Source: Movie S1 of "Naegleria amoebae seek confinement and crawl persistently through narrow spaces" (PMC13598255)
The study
The authors film the amoeba Naegleria gruberi (strain NEG-M), a nonpathogenic relative of the "brain-eating amoeba" N. fowleri, in environments of different geometry and ask how it crawls in each.

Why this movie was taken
It is the baseline, with unconfined cells on glass coverslips. Four parts, labelled A to D, appear to play one after another. Live cells are in DIC (100x oil; 2 s per frame stated for the Fig. 1A experiments, 2 mM Tris). In A to C the same cell is then fixed and stained in place: phalloidin reports actin polymer and DAPI reports DNA (teal and magenta in the matching figure; movie colours not checked). Flashing lines in B are the authors' marks for actin arcs (curved bands of actin polymer). D shows two cells, with author labels B (bleb) and L (lamellar protrusion). Scale bars: 10 µm in A and B, 20 µm in the last frame of D. The clock reads 00:00 in the first frame and 00:40 in the last; it probably restarts between clips.

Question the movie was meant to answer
What kinds of protrusion do unconfined cells make, and how does protrusion shape relate to actin polymer?

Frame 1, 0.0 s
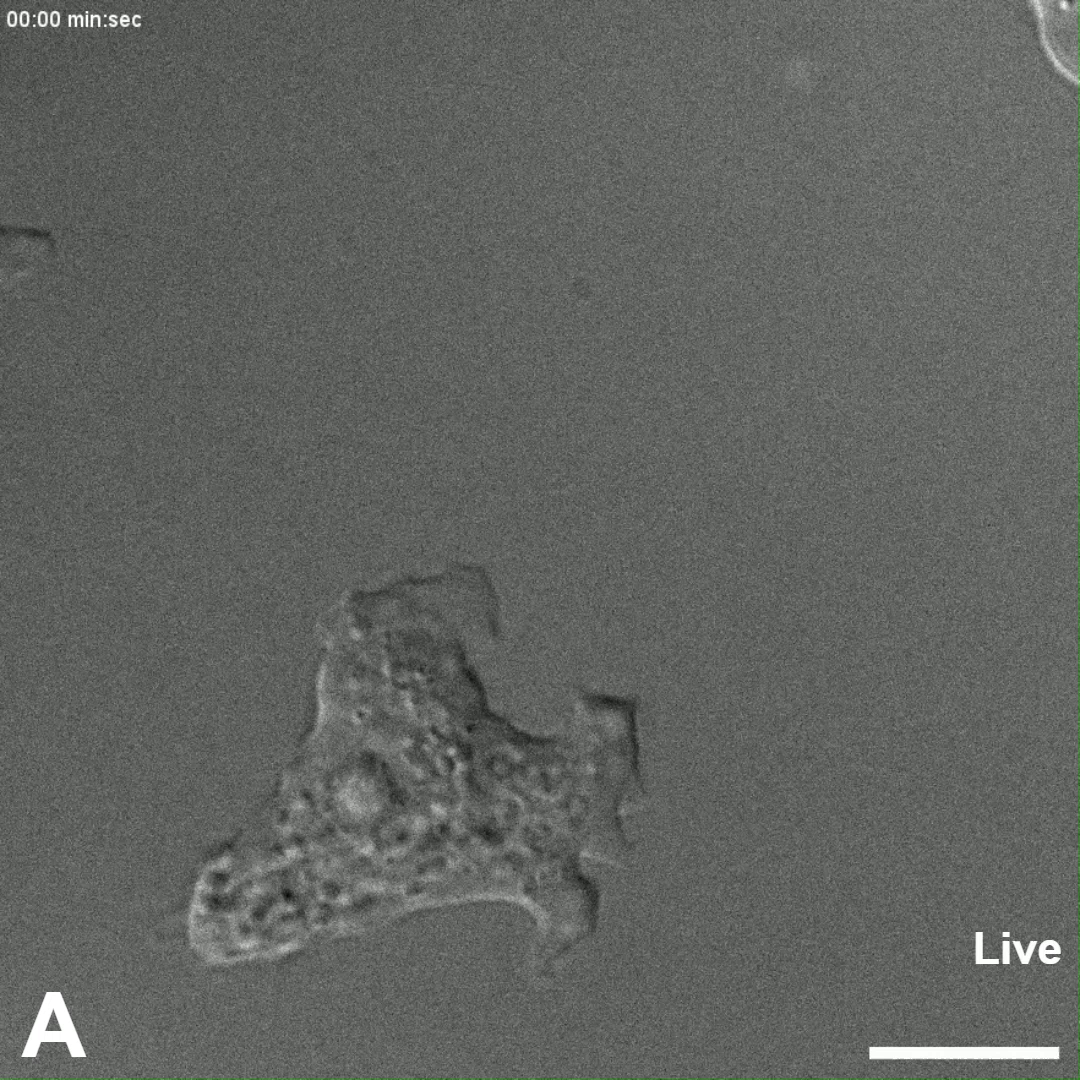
This is a Naegleria gruberi amoeba on open glass, free to choose its protrusions. Naegleria amoebae lack cytoplasmic microtubules except during mitosis (PMC9036621), so shape and movement rest on actin. In other crawling cells, branched Arp2/3-nucleated networks push out thin lamellar sheets, while myosin 2 contraction raises internal pressure that can drive blebs, where membrane bulges off its cortex. Naegleria has three myosin 2s and contractile actin networks, and is known to use both actin-filled protrusions and blebs, but what myosin 2 does in its crawling is untested (PMC12139777). The dilute Tris is strongly hypo-osmotic, so the cell should also be pumping out water through contractile vacuoles. DIC reports shape but not actin, so fixing and staining this same cell will test which protrusions contain polymer.

The cell is now spread, roughly 25 µm across, and extends in several directions at once. Its two broadest protrusions are thin, angular sheets almost free of organelles, as expected if a dense actin network excludes vesicles; a smaller one projects beside them. The smooth, concave margins between protrusions suggest edges under tension, held between adhesions. Vesicles and vacuoles fill the thicker body, around a round, smooth structure that is probably the nucleus with its large nucleolus, though a contractile vacuole is possible until DAPI decides. The narrow, granular end opposite the sheets, with faint wisps beyond it, is probably the rear, but one frame cannot establish direction. No rounded, clear bleb is evident.

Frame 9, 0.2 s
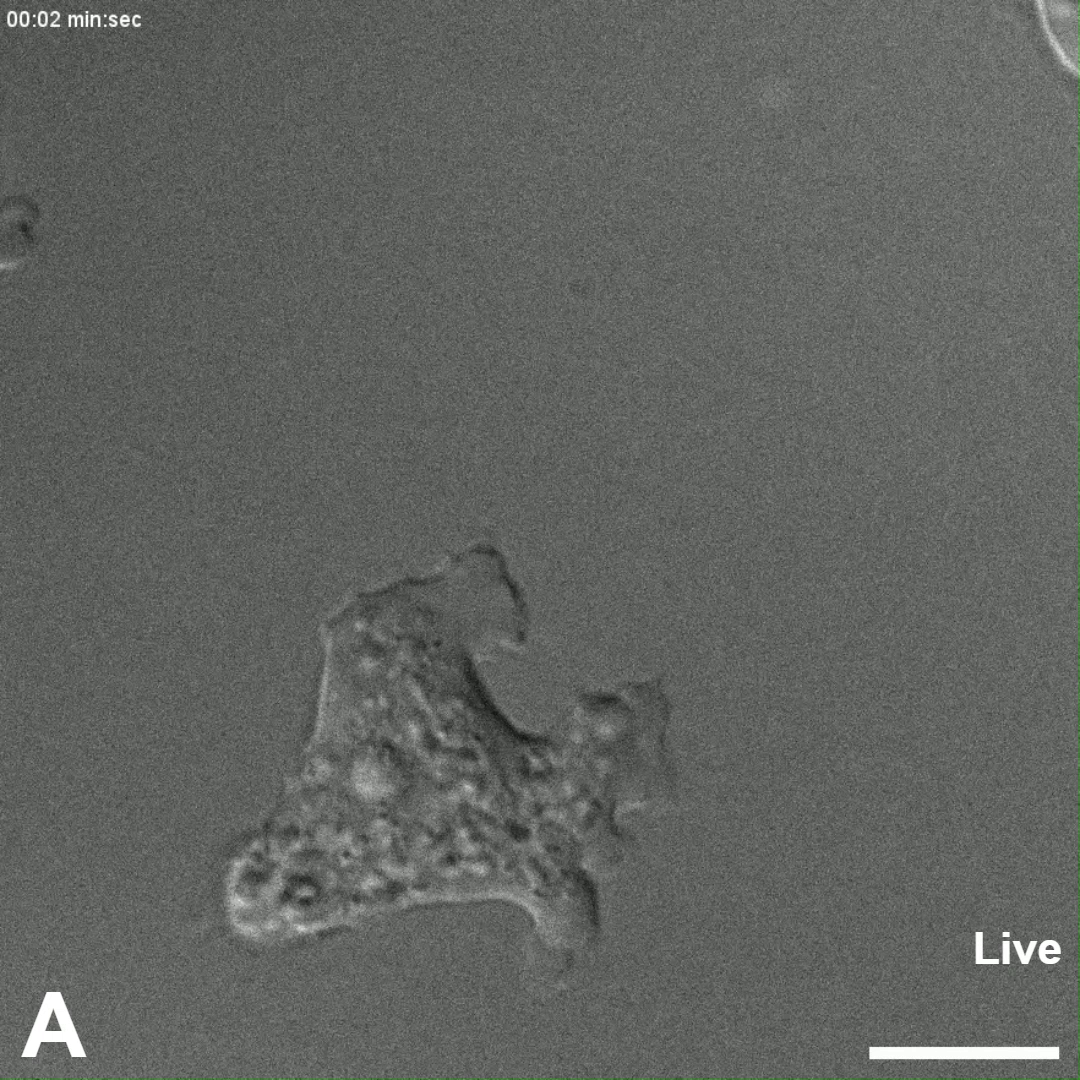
The amoeba is crawling toward its two broad sheets, with front and rear moving together. In two seconds both sheets push forward about 2 µm and the narrow granular end draws in by a similar distance, confirming it as the rear. That is about 1 µm/s, fast for a crawling cell but in keeping with this genus. The sheets stay thin and nearly organelle-free as they extend, as expected if new actin polymer is pushing the membrane outward, though DIC cannot show this.

The body follows: the probable nucleus shifts more than 1 µm the same way, and vesicles now crowd the sheet bases. Rear contraction by myosin probably helps drive this flow, and the rear has become rounder and more compact. The smaller side protrusion and the notch between the sheets barely move. The notch edge has smoothed into a taut curve, suggesting that the competing fronts stretch it between them. Still no clear bleb appears.

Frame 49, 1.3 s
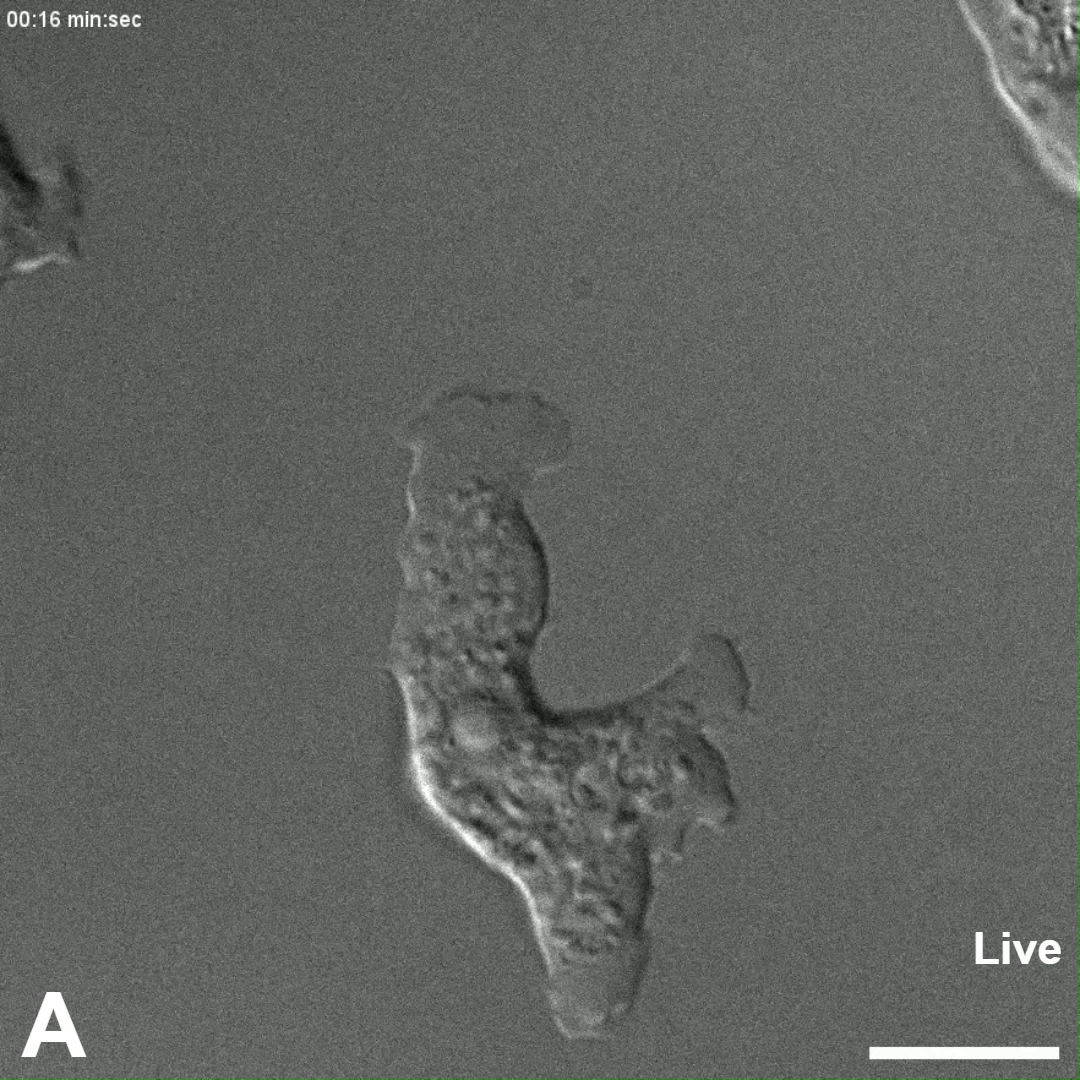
The amoeba has dissolved its old rear and split into three arms, with the foremost sheet becoming the main front. That lamella advances about 8 µm in 14 s (0.6 µm/s), then widens into a nearly organelle-free cap, as continued actin assembly along its edge would produce. The two competing protrusions extend less, though the formerly small side arm is now broad and filled with granules.

The granular rear withdraws about 7 µm in the first six seconds, then merges into a smooth, slanting margin. Contraction there probably pushes cytoplasm into the arms, carrying the probable nucleus about 6 µm. That body stays round throughout, which mildly favours a nucleus over a contractile vacuole.

By clock 12 s, a smooth, rounded bulge has appeared beside the lamella, on the notch side, already containing granules. It could be a pressure-driven, bleb-like expansion, but its onset is not resolved and DIC cannot show whether cortex separated. It persists as the stalk's flank.

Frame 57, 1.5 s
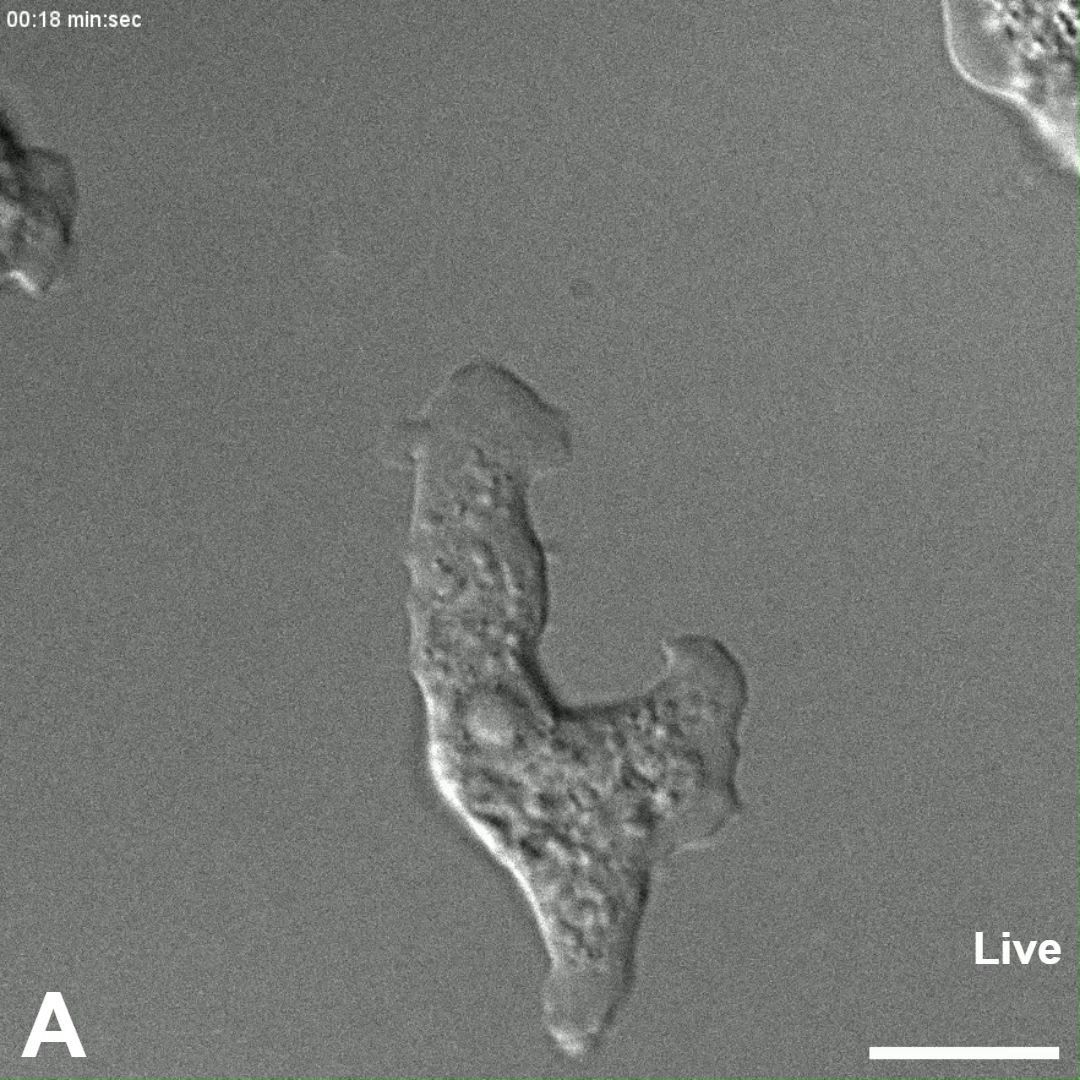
The amoeba is turning its ragged side arm into a second lamella while the main front keeps advancing. Within 2 s the cleft between the arm's two lobes fills by about 2 µm, leaving one continuous, scalloped sheet with granules close behind it. Neighbouring actin networks probably spread along the edge and joined, though cytoplasm flowing into the arm could also have helped.

The main lamella gains about 1.4 µm at its centre while its notch-side corner stays put, changing a flat cap into a peak; growth is thus local rather than uniform along the edge. The opposite, slanting margin and stalk flank draw in by about 1 µm, probably through contraction. The probable nucleus shifts about as far, but diagonally between the side arm and the main front, so neither arm is yet clearly receiving more of the cytoplasm. The third arm narrows as its tip creeps outward by about 1 µm.

The earlier bulge's outer edge has hardly moved and has become flatter and more uneven, so it is no longer expanding like a growing bleb.

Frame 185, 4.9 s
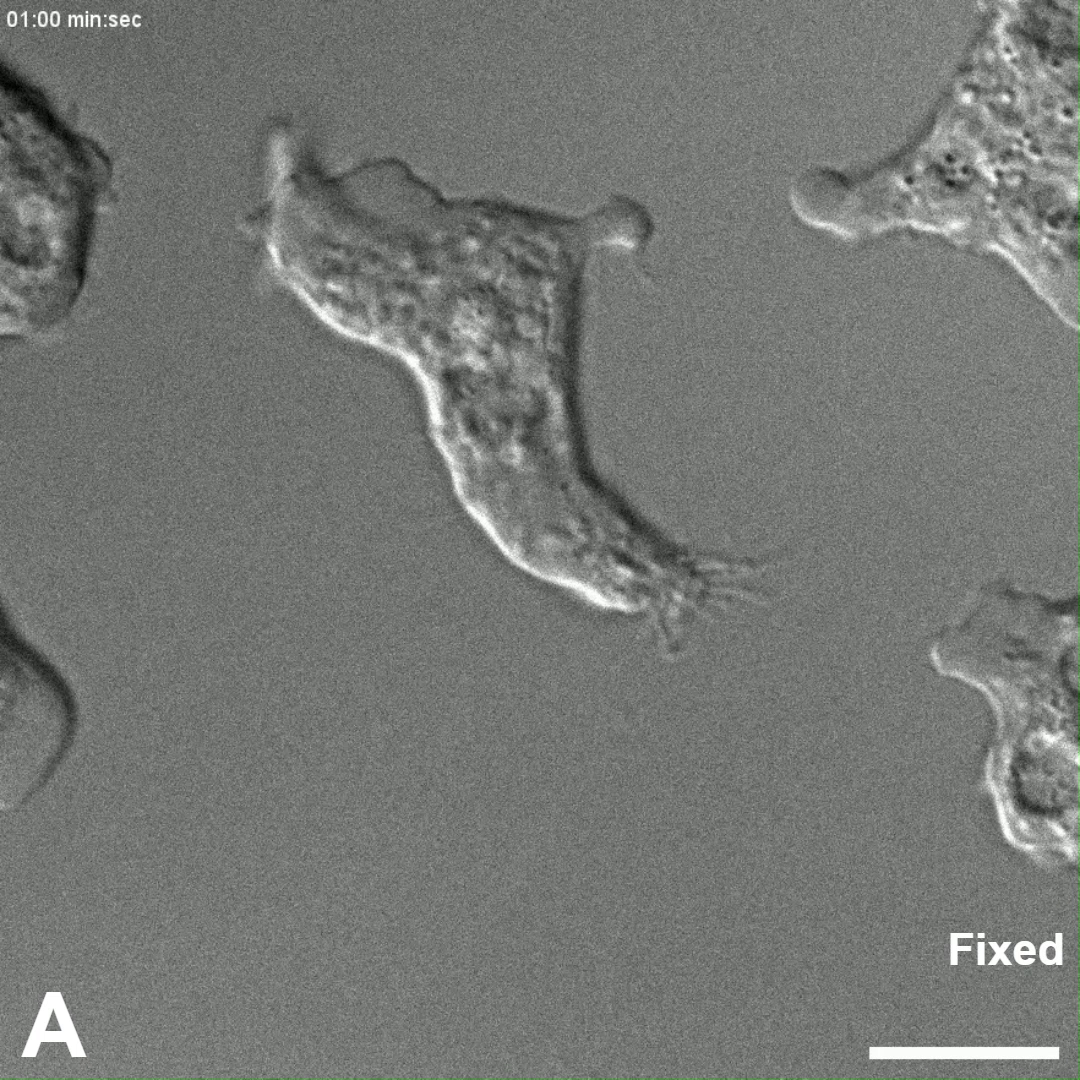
The amoeba has settled its contest between fronts: the main arm won and the side arm became its rear. The third arm tapered, drew out a thin fibre and was absorbed by clock 32 s. The side arm still made sheets and, at 40 s, a smooth dome about 5 µm wide that already held granules; at 42 s a clear cap about 4 µm wide stood beyond them, the best bleb candidate so far. By 46 s an angular sheet stood there, perhaps because actin refilled the bulge.

The side arm then collapsed rapidly. By 54 s it was a tail trailing thin retraction fibres, probably membrane tethers left at adhesions as myosin pulled the rear in. The probable nucleus moved steadily forward, about 19 µm in 36 s. Meanwhile the front forked, then broadened between its two horns.

The authors label the cell fixed from 60 s, though one frame cannot show whether it has stopped moving. The fibres predate that label, and so does the knobbed front corner, which had rounded up by 56–58 s. It could therefore be a natural bleb, unless fixative was already acting; a neighbour's tip carries a similar knob. Phalloidin can test for polymer there.

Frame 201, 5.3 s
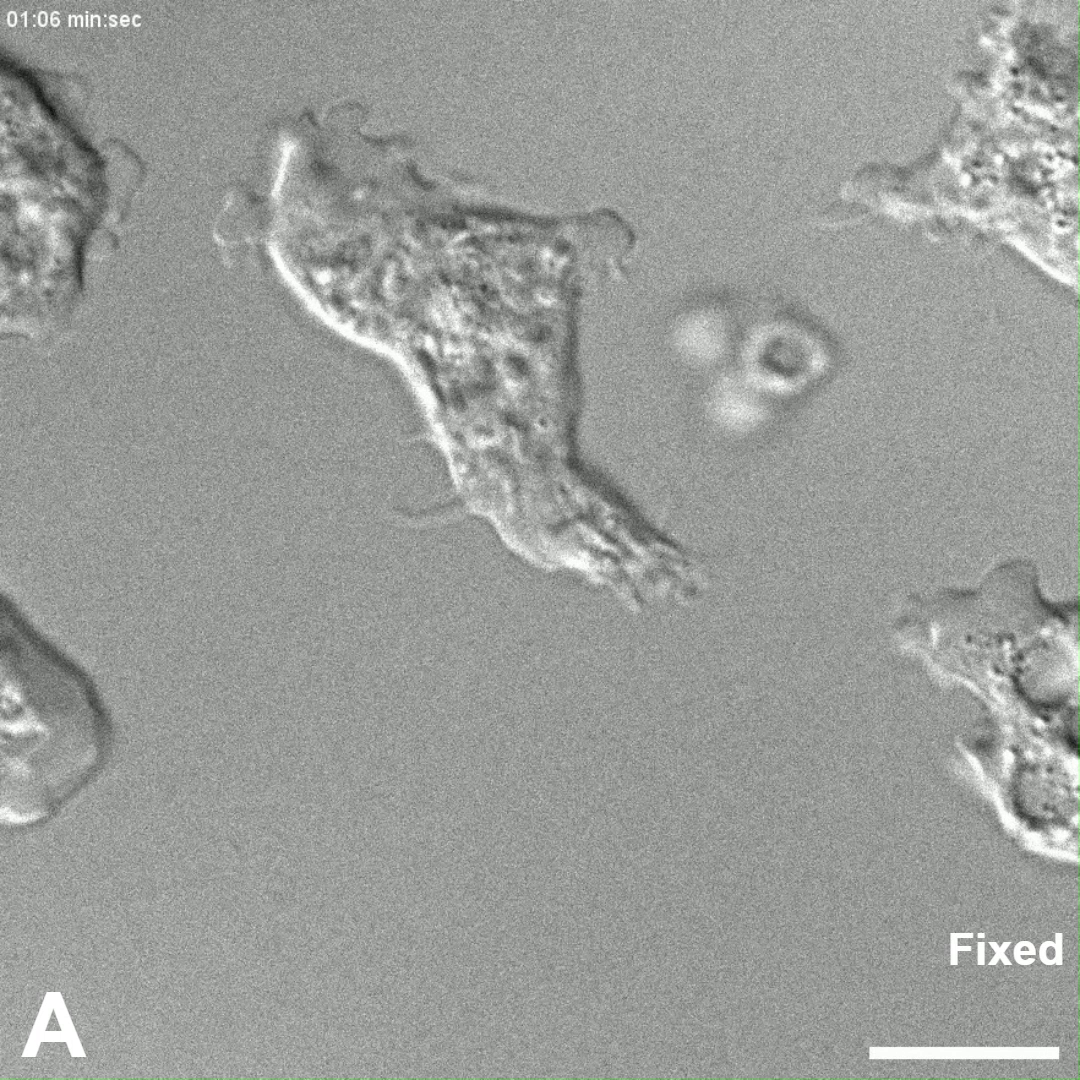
The amoeba is being fixed over several seconds rather than frozen at once. Its central margins hold their line, but the tail draws in by about 2 µm during the first 2 s, the pace it kept before the fixed label, and then nearly stops. The trailing fibres shorten or drop from view by clock 64 s, and the tail end splays into coarse strands. Residual contraction that dies away as the chemistry crosslinks the cell would explain this timing, though shrinkage could contribute.

Meanwhile the front sheet's smooth edge becomes frilled, and thin loops and threads appear along the sides. The knobbed corner loses its rounded relief within 2 s and flattens into a faint, ragged-edged lobe, while a neighbour's knob collapses too. That fits poorly supported membrane losing pressure. Because the knobs formed before the label but collapsed after it, they may have been natural blebs, yet an early effect of fixative is not excluded, so they are weak evidence.

Another neighbour still extends a smooth margin by about 2 µm, by crawling or swelling. Phalloidin will therefore report actin in edges slightly altered from life.

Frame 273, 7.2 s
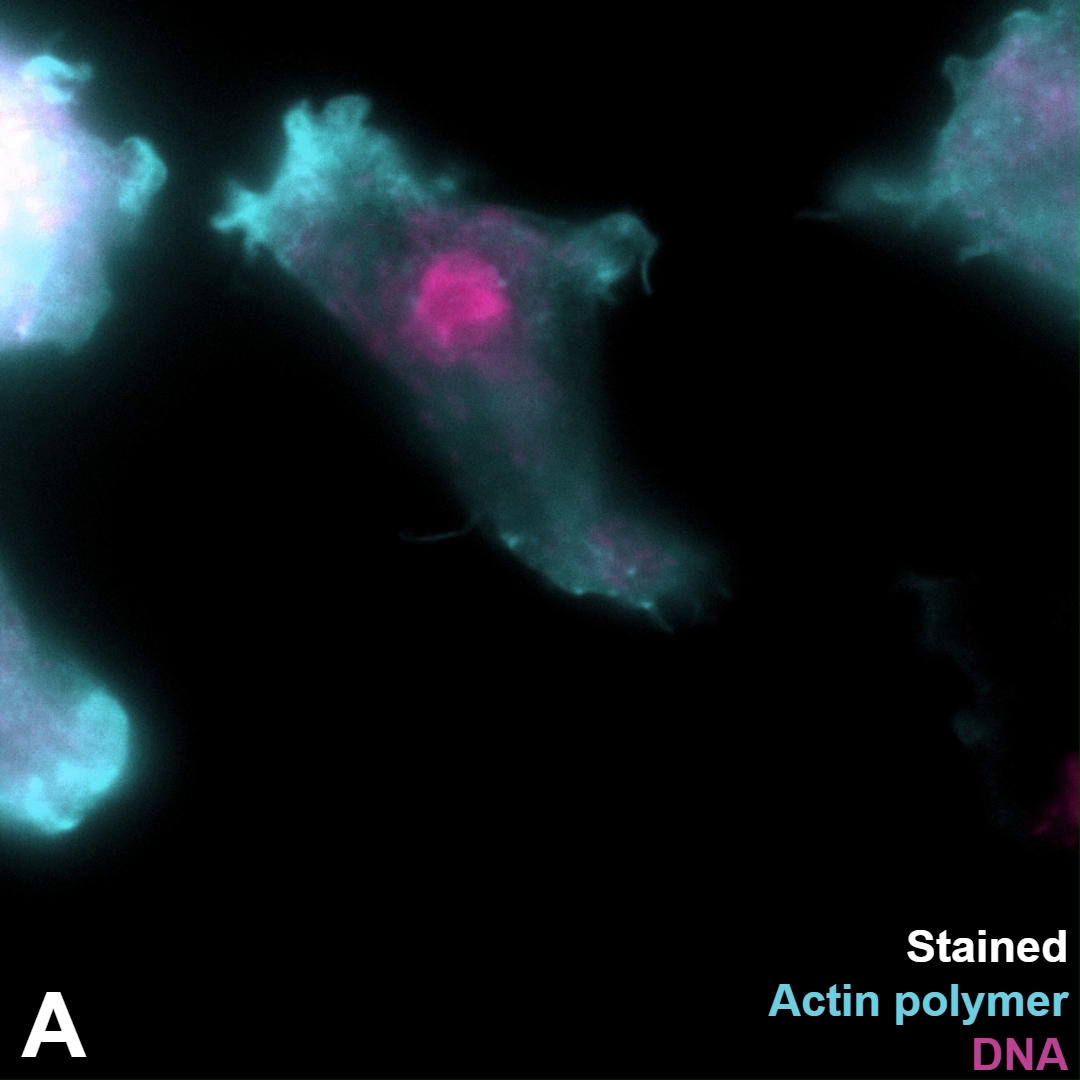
Phalloidin shows that the amoeba concentrates actin polymer in its front sheet, as expected if actin assembly had been pushing the lamella forward. Polymer is brightest across the thin, ruffled front and extends into the opposite horn. Because a thin sheet would look dim in widefield if polymer density were uniform, this is real enrichment. A neighbour's broad end carries a similar cap. The body is dimmer, while the tail has small puncta along one margin, possibly adhesion or cortical sites.

The collapsed front corner also contains polymer, weakening my reading of poorly supported membrane. Naturally occurring blebs remain untested here. The side fibre stains at least partly, so it is not purely bare membrane.

DAPI reveals one compact, 4–5 µm nucleus behind the lamella, supporting the earlier identification; fainter surrounding DNA is probably mitochondrial or ingested. The cell now looks flatter and more frayed, but holds still in the later fixed frames, so processing, not crawling, probably altered it.

